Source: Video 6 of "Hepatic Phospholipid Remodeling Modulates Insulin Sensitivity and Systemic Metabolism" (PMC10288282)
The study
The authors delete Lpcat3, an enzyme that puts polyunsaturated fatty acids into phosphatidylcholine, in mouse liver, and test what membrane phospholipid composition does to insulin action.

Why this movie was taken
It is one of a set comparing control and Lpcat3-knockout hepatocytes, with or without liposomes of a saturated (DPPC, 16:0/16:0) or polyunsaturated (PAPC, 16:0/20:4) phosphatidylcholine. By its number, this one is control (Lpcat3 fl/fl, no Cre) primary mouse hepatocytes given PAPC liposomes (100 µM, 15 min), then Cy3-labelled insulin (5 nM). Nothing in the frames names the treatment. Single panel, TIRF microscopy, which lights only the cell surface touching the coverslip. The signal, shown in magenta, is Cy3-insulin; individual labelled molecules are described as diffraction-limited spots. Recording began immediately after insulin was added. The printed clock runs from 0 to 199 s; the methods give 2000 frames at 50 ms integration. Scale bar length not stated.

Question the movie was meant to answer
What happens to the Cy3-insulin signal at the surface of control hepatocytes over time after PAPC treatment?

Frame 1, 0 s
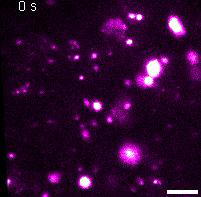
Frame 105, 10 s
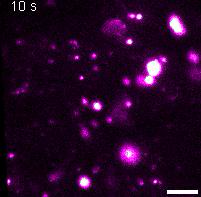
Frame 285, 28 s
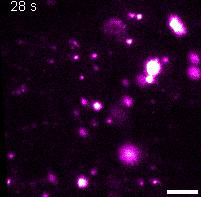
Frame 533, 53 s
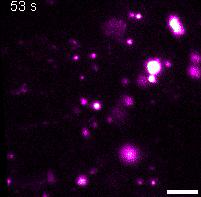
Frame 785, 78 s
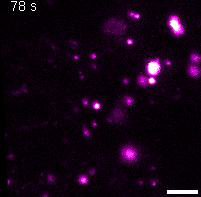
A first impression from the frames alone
A compact spot opens into a thin beaded line in about 2 s. Seen, from the earlier frame-by-frame notes: at 21 to 23 s a weak spot becomes a line about 1.4 scale bars long with summed signal roughly level; a faint line is visible in later sheets. It is the fastest shape change in the movie. Inference: a vesicle being drawn into or emptying into a tubule, cargo spreading along a pre-existing tubule, or a fibre at the cell margin settling onto glass. Conserved signal argues against simple bleaching or detachment. Few photons make the length and conservation uncertain.

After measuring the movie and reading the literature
A glowing insulin spot fades as a line brightens
In one event in one mouse liver cell, a small spot of labelled insulin lost most of its light within about two to three seconds while a faint line already running beside it brightened; the cause could not be determined from the movie.

This is one main event, with one slower companion, in one cell. It was not seen in the five other movies opened, and the decisive test, a second label for membrane or cytoskeleton, cannot be run.

Under a control hepatocyte, a spot of labelled insulin loses most of its light at about 21-24 s while a thin line running through it brightens. That much is real. Spot contrast falls from 25.2 to 16.1 to 3.4, and the line's far part rises roughly two- to four-fold. Whole image blocks brighten too, there is no image jump, and simulated compression weakens faint lines but does not create one.

The first description needs correcting. Averaging frames 60-213 shows the line already there, at a contrast of 1.88 against at most 0.92 on ten parallel controls, and one of its beads is present from the start. The sharp left end is a compression block edge. The summed signal is level for about a second, then lower by 16-31%, depending on the baseline.

Order along the line was the proposed test, and it came out mixed. The stretch beside the spot rises at frame 215 and the far part at 225 (221-229), about a second later, but no order is resolved within the far part. The stretch between never brightens and the other side dims. This suits spreading in part and settling in part.

A second line grows leftward from another blob about 60 pixels below, between frames 193 and 297. Before that, the blob, the main spot and a bead on its line brightened while most spots dimmed. This could mean that the cell edge moved locally. Against it, only 5 of 43 spots brightened by more than 5%, near neighbours did not, and opposite correlations just as strong occur in the same set, so it is a hint and not a test. Much later the far line brightens again without the spot.

I therefore leave the cause open: local movement of a pre-existing process or fold, about 40%; insulin or membrane spreading along a pre-existing line or tubule, about 37%; collagen or cationic liposome material on the glass, about 10%.

The absence elsewhere is weak, because the automatic searches did not isolate the known event. The paper does not mention it; Figure 5G samples this field every 50 s. The nearest paper opened shows slow cargo drift on retraction fibres; receptor-filled surface tubules are also known. What is left is a single unexplained example with insulin, and a caution that a spot may fade without clear evidence of internalization.

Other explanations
1) Insulin or membrane from the spot spreading along a pre-existing tubule or membrane line, about 37%. FOR: spot loss and line gain coincide; near at frame 215, far at 225; sum level for ~1 s; the lower line also extends away from its blob. AGAINST: x38-43 never rises; x54-60 falls; sum then drops 16-31%; no order within the far part; late brightening without the spot.
2) New tubule drawn from a vesicle by a motor, about 5%. AGAINST: the line and one bead are there before; the far part rises together.
3) Insulin on collagen fibres of the coated coverslip, or on cationic (DOTAP) liposome material, about 10%. FOR: Methods. AGAINST: beads shift later; no such line seen in liposome-treated Videos 5 and 8 (weak).
4) Spot leaving or bleaching, with the line change coincidental, about 6%. AGAINST: coincidence within ~1 s.
5) Compression, focus or display artefact making the whole event, about 2%. AGAINST: checks. Compression does set the sharp left end.

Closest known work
Nearest, PMC2518865 (opened by passages): receptor-bound virus particles on filopodia and retraction fibres drift at 2.2 +/- 0.8 um/min with actin retrograde flow; it cites the EGF receptor doing likewise. Same: beads on a line at the cell surface with slow drift. Differs: HeLa cells, single particles, no spot fading as a line brightens within seconds. Speeds cannot be compared because pixel size is unstated.
PMC6912536 (opened by passages): T cell receptor fills GRAF1 tubules still joined to the plasma membrane, seen by TIRF. Same: receptor cargo in surface-connected tubules. Differs: T cells, mutant Cdc42, no insulin, no spot emptying in the passages read.
PMC8325962 (opened by passages): tubules emerge from macropinosomes. Differs: fluid cargo, RPE-1 cells.
PMC5525284 (abstract only): spread of cargo after vesicle fusion in TIRF, modelled as lateral diffusion. PMC2695004 (abstract only): insulin receptor endocytosis by caveolae in adipocytes, by fractionation.
Left as new: only that such a rearrangement was seen once with labelled insulin in a hepatocyte; the mechanism is unproved.

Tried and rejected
Kymograph front: not continuous; only near-before-far order survives. Pure compression artefact: rejected by luma block means and JPEG simulation. Global stage or focus jump: none found. Strict signal conservation: not supported after the first second. Shared brightening as proof of regional movement: too few spots (5 of 43) and correlations too loose to count as a test. Two automatic line detectors: poor positive control, so their negatives are not counted; candidates viewed were neighbours of ordinary bright spots. Motor-drawn new tubule: disfavoured by the earlier faint line.

